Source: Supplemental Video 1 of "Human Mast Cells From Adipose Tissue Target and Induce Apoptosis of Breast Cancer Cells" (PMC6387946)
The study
The authors grow human mast cells from adipose tissue of cosmetic surgery patients, coat them with IgE antibodies against the tumour antigen HER2/neu, and test how they interact with HER2/neu-positive human breast cancer cells in culture.

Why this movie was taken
It is the live confocal time lapse that accompanies the still pictures of the co-culture. Adipose-derived mast cells sensitized with anti-HER2/neu IgE (trastuzumab IgE in the matching figure) and loaded with MitoTracker Green (green) were added to adherent SK-BR-3 breast cancer cells pre-stained with MitoTracker Red (red). Both dyes serve to tell the two cell types apart. The figure pictures were taken at 20x over 6 h; the frame interval and scale are not given. The movie opens with a title card: colour key on the left, a square image panel on the right, black at first. The last frame is blank. It is unsure whether a control with non-specific IgE is also shown; the visible label names only sensitized cells.

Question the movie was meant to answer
How do the IgE-sensitized mast cells move and behave relative to the HER2/neu-positive cancer cells over time?

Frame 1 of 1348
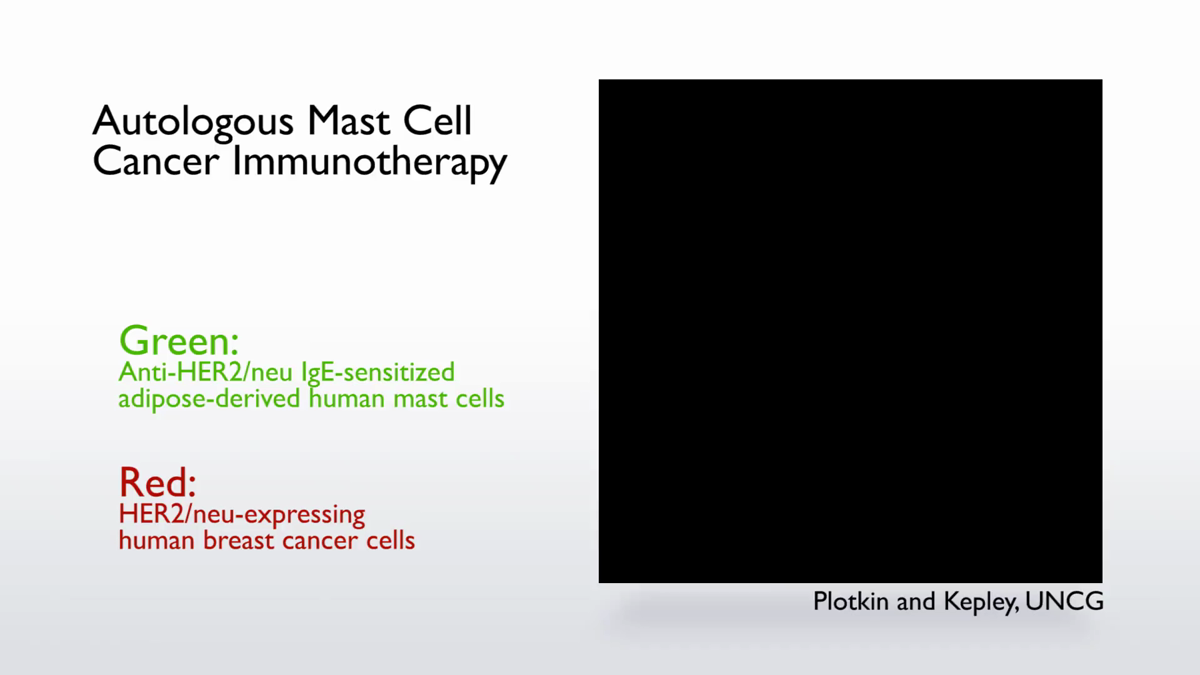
The system pairs two human cell types: mast cells grown from adipose tissue, and SK-BR-3 breast cancer cells, which adhere to the dish and carry very large amounts of the receptor HER2/neu. The mast cells hold anti-HER2/neu IgE on their high-affinity receptor, FcεRI. From other work, IgE bound this way mainly arms the cell, although some antibodies at high concentration can promote survival or activation without antigen (PMC3412263). When a dense antigen on a target surface cross-links it, Lyn and Syk signalling and calcium entry follow, and the mast cell releases granule contents such as histamine and tryptase, then lipid mediators and cytokines including TNF. A HER2-rich membrane could therefore act as both foothold and trigger.

The experiment asks whether armed mast cells move toward, attach to and stay with the cancer cells, and what becomes of those targets. MitoTracker Green marks mast cells and MitoTracker Red marks cancer cells; both dyes load mitochondria, so they show identity and position, not degranulation or death directly. The label names only sensitized cells, so without a non-specific IgE control, contact alone could not be credited to HER2 recognition.

At this moment the image panel is empty behind the title card, so neither cell type is visible and the starting arrangement of the co-culture is still unknown.

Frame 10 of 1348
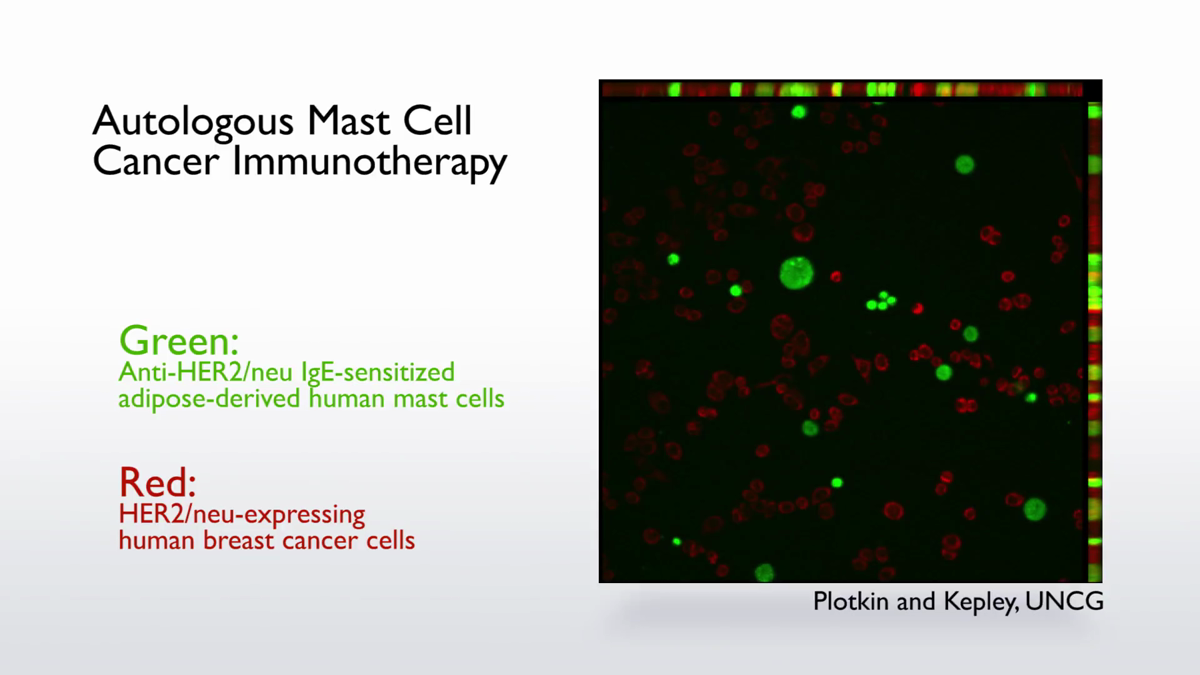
The co-culture starts with the mast cells dispersed among a much larger population of SK-BR-3 cells, and most have little or no visible contact with a target. Roughly seventeen mast cells are rounded, as expected of cells recently added from suspension that have not yet spread. Their sizes differ widely: one is very large, while several small, intensely labelled ones include a tight group of four. Mast cell cultures are often heterogeneous, but the smallest could also be shrunken or dying cells, which MitoTracker Green alone cannot settle.

The cancer cells sit singly or in loose clusters, and many carry MitoTracker Red as a ring around an unlabelled centre, consistent with mitochondria packed around the nucleus. Some are angular or elongated, which fits adhesion to the dish.

A few mast cells already lie beside cancer cells, but chance settling could explain that. No cell visibly moves; the rising signal is the video's fade-in, not dye uptake or activation.

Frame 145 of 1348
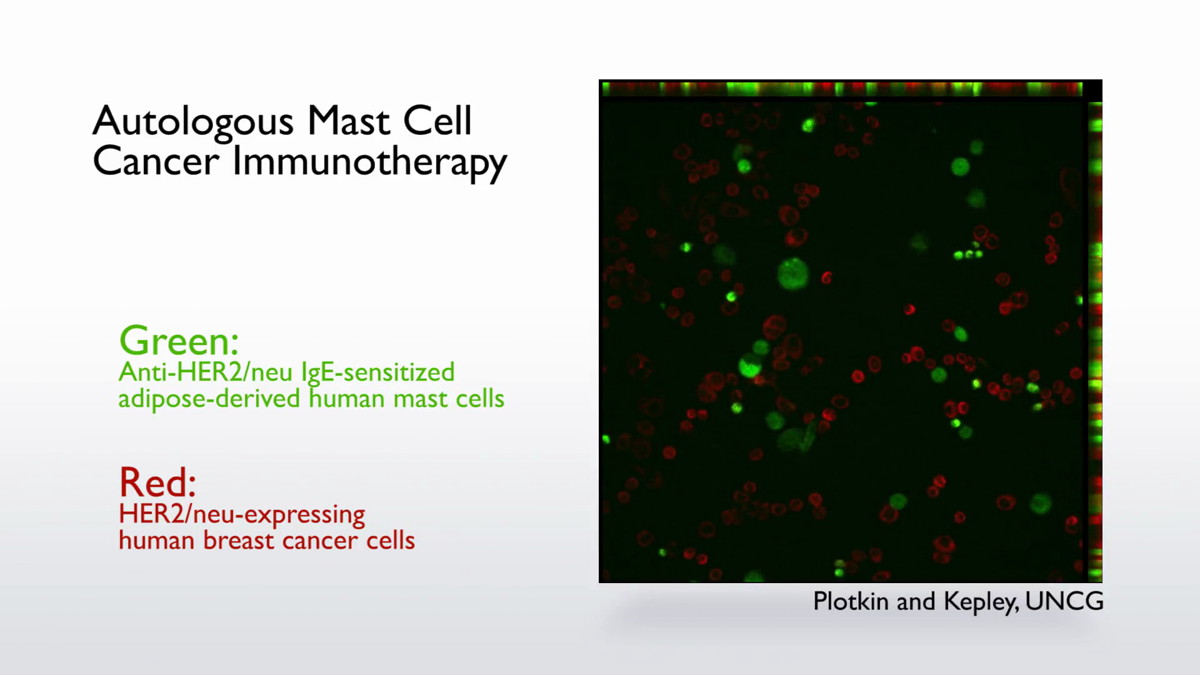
Small, loosely attached mast cells are now on the move, while most large ones hold their places. More than a dozen further mast cells first appear within a single image step, roughly doubling the count, probably by settling from suspension. The tight group of four then travels to a cancer cell cluster and slows beside it. A lone small mast cell moves in much the same direction, passes every target and leaves the field. Another waits near a chain of cancer cells, then crosses open space at about two cancer cell widths per step and stops beside a cancer cell pair. Similar headings at different speeds suggest that cells with weak grip are carried by the medium until something holds them; crawling is possible, and HER2 capture is only a guess.

One large bright mast cell shifts by about its own width and ends with its mitochondrial label crowded to one side, which could reflect polarization or internal damage. Nearby, a large pale one becomes irregular and diffuse, perhaps spreading or losing integrity. General MitoTracker Green dimming may be bleaching.

Most cancer cells stay put, though several angular ones have rounded up without obvious mast cell contact. That could be weakened adhesion or rounding before division, so direct attack is not shown.

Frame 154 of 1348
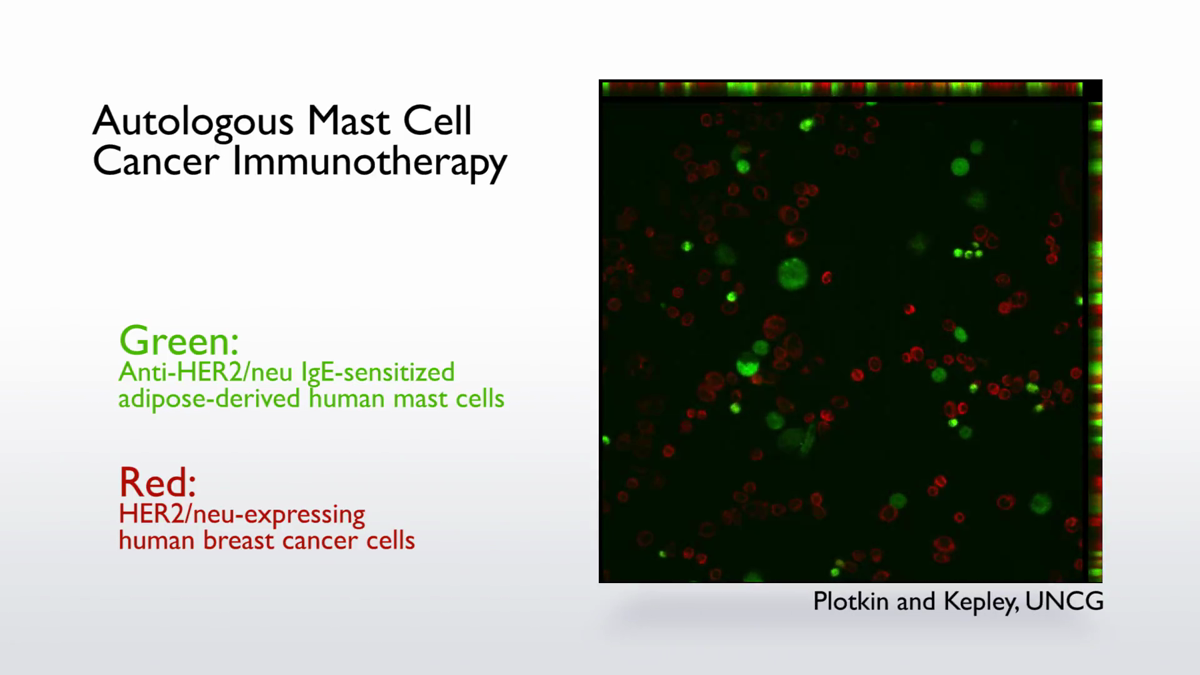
The co-culture is in a quiet phase: almost every mast cell and cancer cell keeps its position, and no clear new contact forms. The four small mast cells that travelled together now stay beside their SK-BR-3 cluster. Their arrest fits adhesion, possibly through IgE bound to HER2, but it would look the same if the medium had stopped moving, and the interval is too short to show lasting capture.

The mast cell with one-sided label keeps that asymmetry, though the edge of the labelled zone becomes more ragged, so its mitochondria or internal compartments are probably still rearranging. Its large pale neighbour stays diffuse and irregular without breaking up further.

Several small mast cells touching cancer cells carry both MitoTracker signals. Overlapping cells, dye transfer, uptake of cancer cell material or spectral bleed-through could each explain this. The cancer cells show no new rounding or loss, and a brief rise in MitoTracker Red across the whole field reverses, so it is not a mitochondrial response.

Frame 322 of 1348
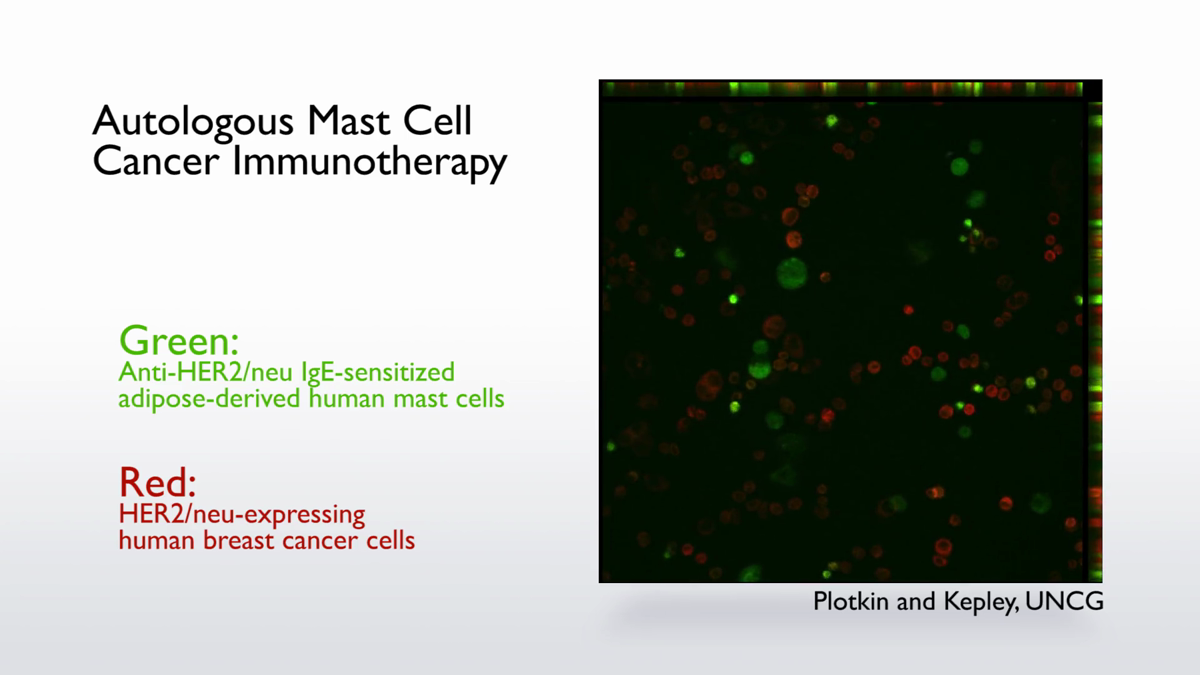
The small mast cells now shift about on their targets, while cancer cells nearby carry on dividing. The travelling group stays beside its SK-BR-3 cluster but changes from a row into a compact patch, with its members crowding against and partly over a cancer cell. Elsewhere, one small mast cell passes from one side of a cancer cell pair to the other, and the two partners end up farther apart. These rearrangements in different directions favour local crawling over bulk drift. IgE binding to HER2 could hold these contacts, but general adhesion could too.

Two SK-BR-3 cells, neither touching a mast cell, divide early on: each is round with filled-in label, splits in two, looks ragged for several images and then becomes a pair of small round cells. At least part of the cancer cell rounding is therefore mitotic, and no killing is shown.

The mast cell with one-sided label becomes dimmer and more evenly labelled, so its asymmetry was probably a passing redistribution, though loss of dye from mitochondria would look similar.

Many cancer cells, including some away from mast cells, gradually take on a mixed MitoTracker signal. That weakens uptake by contact as the explanation for double label. Their MitoTracker Red does not rise meanwhile, which makes bleed-through from it less likely than leaked dye or autofluorescence.

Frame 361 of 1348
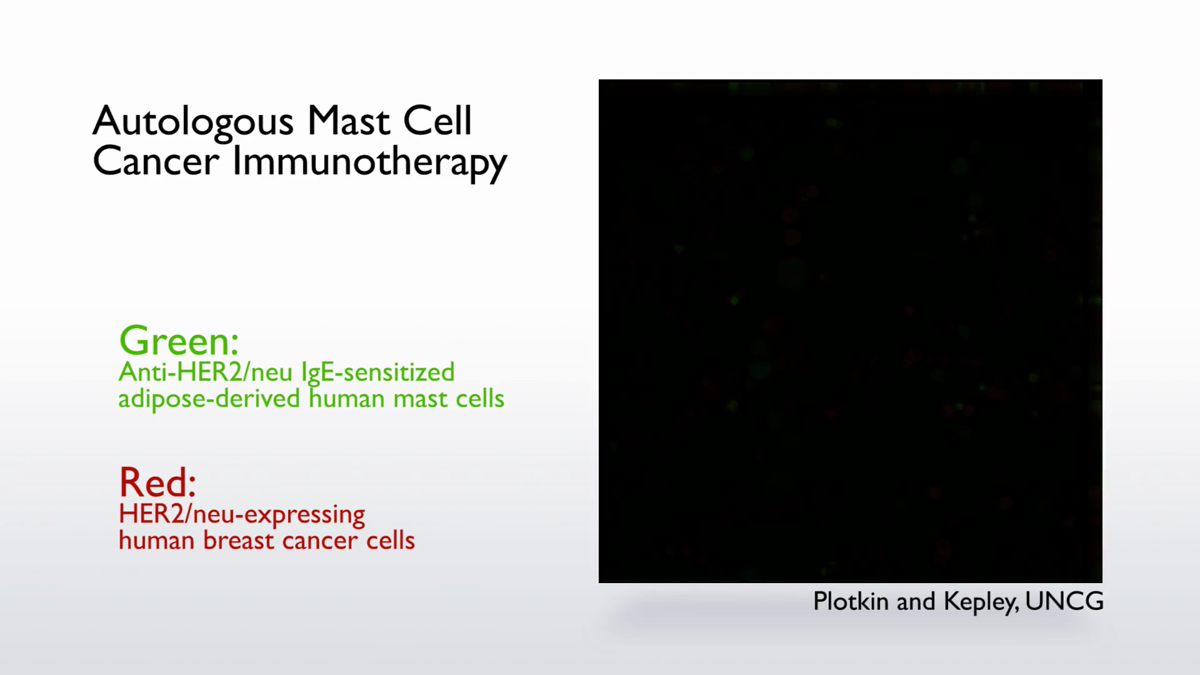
One SK-BR-3 cell now divides, away from any labelled mast cell. It is a round disc of MitoTracker Red with an unlabelled bar across it, as expected when mitochondria surround the chromosomes at metaphase (PMC3749163). Midway it pinches and separates into two halves, which move apart and become dim and ragged. That ragged stage resembles fragmentation, but the two cells that divided earlier passed through it too before their daughters rounded. An abnormal division or death during it cannot be excluded, because these daughters are not seen to recover. Either way, a cell with no mast cell contact is not evidence of IgE-directed killing.

The travelling mast cell group still jostles against its cancer cell without leaving, which strengthens the case for adhesion over chance passage. A bright mast cell elsewhere becomes more elongated, perhaps by spreading. Most other cells of both types hold their positions.

The final loss of both signals together is the video's fade-out, not dye loss or mass death, so the eventual fate of these contacts stays unknown.

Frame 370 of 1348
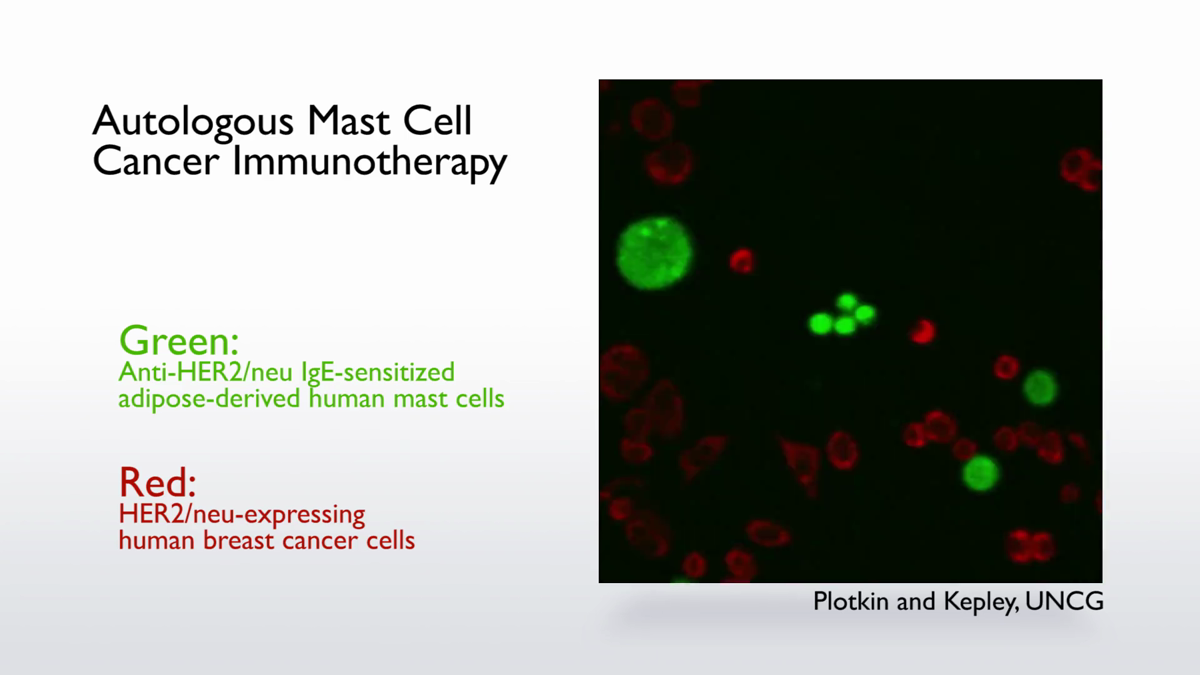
The co-culture is back at an early, pre-contact state, seen closer up: the same very large mast cell and group of four small ones suggest a replay of the first field, so later events here would not be an independent repeat. The four small mast cells touch one another but no SK-BR-3 cell, so any HER2-driven capture has yet to happen. Two medium mast cells already lie close to or against cancer cells, perhaps by chance settling.

The giant mast cell has a mottled MitoTracker Green label with bright foci, probably clustered mitochondria; the dye does not identify secretory granules. The small ones are smooth, round and evenly labelled, which leaves their health uncertain.

Angular SK-BR-3 cells are spread and attached, with mitochondria around a dark nucleus. Two isolated ones are small and compact with crescent-shaped label, perhaps poorly attached or already stressed, so rounding alone cannot be blamed on mast cells. No cell moves as the image fades in.

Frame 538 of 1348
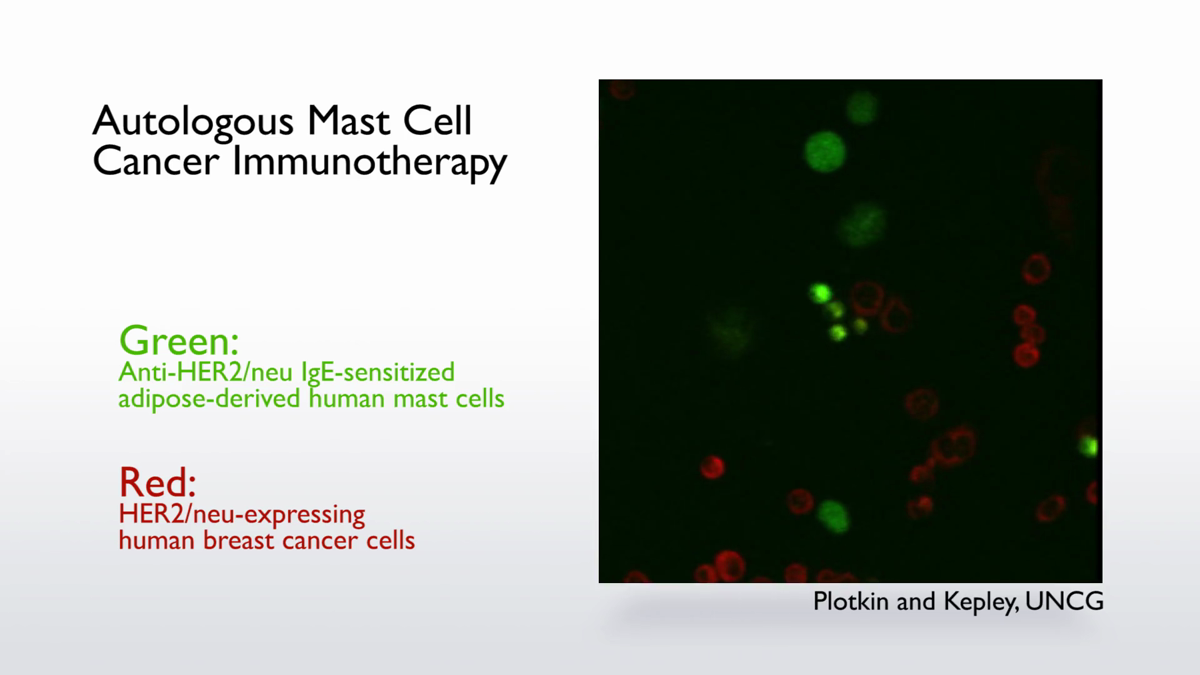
The four small mast cells travel as a unit to an SK-BR-3 pair, then stop and rearrange against it. The view follows them, so nearby cancer cells, which keep their mutual spacing, give the fixed reference. The group passes close to a compact cancer cell without attaching, and by mid-interval rests beside the pair. It forms a row, then packs along the nearer partner. A lone small mast cell moves in much the same direction and leaves the view without stopping, so the approach is probably passive drift. HER2–IgE binding could supply the hold at the pair, but ordinary adhesion remains possible.

During the approach, before clear contact, their even MitoTracker Green label becomes patchy or crescent-shaped; mixed label appears later. This suggests mitochondrial rearrangement or stress, not necessarily HER2 signalling.

Another mast cell stays beside the same cancer cell throughout and becomes oval, perhaps by spreading. Late on, a different SK-BR-3 cell, round with filled-in label, appears to divide: it draws out into two bodies briefly joined by a thin strand of MitoTracker Red, and the two halves are still irregular at the end. No mast cell visibly touches it, and this replays one of the first-pass divisions. The large pale mast cell fades further, probably from bleaching, dye loss or defocus.

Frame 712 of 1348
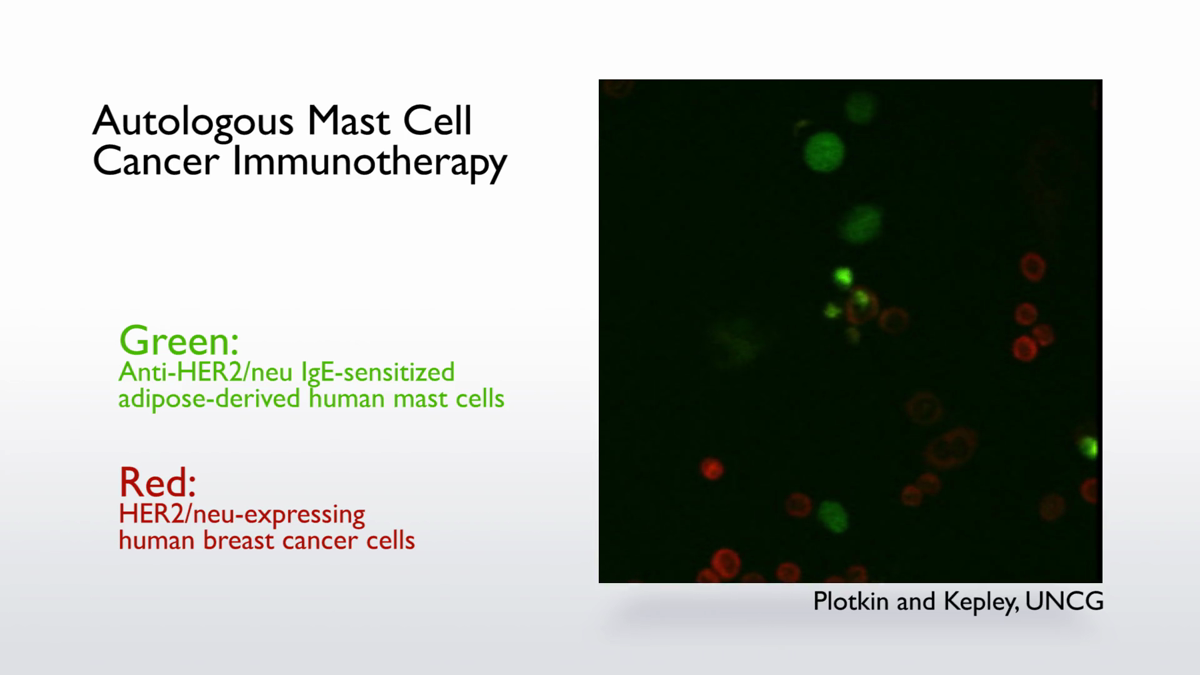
One of the four small mast cells now moves onto, or possibly into, the nearer SK-BR-3 cell: it crosses the edge early and then stays within the ring of MitoTracker Red. The other three redistribute around that cell's near side, one dimming and another becoming smaller and irregular. These separate paths, while the cancer pair barely shifts, favour active adhesion and crawling over drift. IgE binding to HER2 could hold the contact, but this flat view cannot tell overlap from engulfment. The cancer cell keeps its ring and gains mixed label, so contact has not visibly destroyed it.

The two halves of the dividing SK-BR-3 cell become adjacent small round cells, each re-forming a mitochondrial ring, which confirms division: the ragged look just after the split was a passing stage, not breakdown. Another elongated cancer cell rounds up and its label fills in, without visible mast cell contact, which fits either mitotic entry or stress.

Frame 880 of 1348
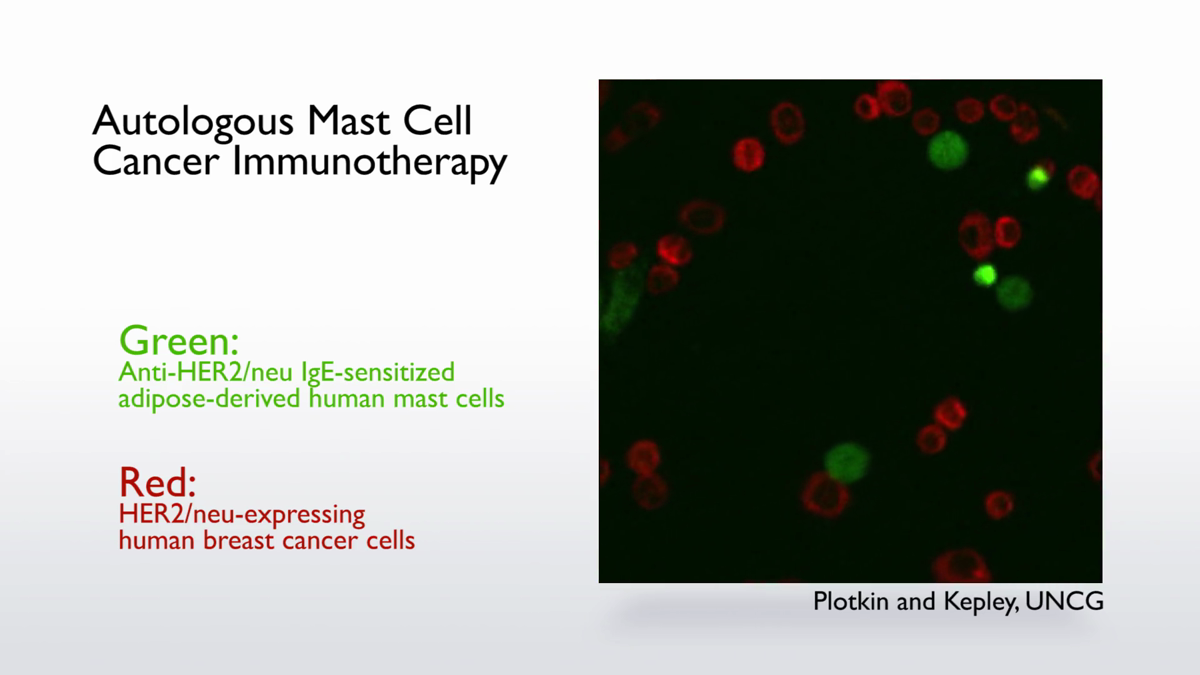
The small mast cell last described as on or inside the SK-BR-3 cell reappears at its edge, so it was more likely overlying its target than engulfed. That cancer cell ends up smaller, with a filled-in ring and mixed label. This could reflect deformation, stress or mitotic rounding; killing is not established.

The movie then cuts to another part of the same early field, again with several mast cells appearing in a single image step. A lone small mast cell stays near a chain of cancer cells without settling on it, then leaves, crosses open space within a few steps and stops between a cancer pair and a paler mast cell. It can be followed from image to image, so this is one cell. A transit of about two cancer cell widths per step, on a heading like that of the first-pass travellers, suggests a poorly attached cell carried by the medium, although rapid crawling remains possible. HER2-directed attraction is unproven.

A large mast cell stays against one intact cancer cell, consistent with stable adhesion. Another, mottled while touching cancer cells, becomes elongated and diffuse, perhaps spreading or losing integrity.

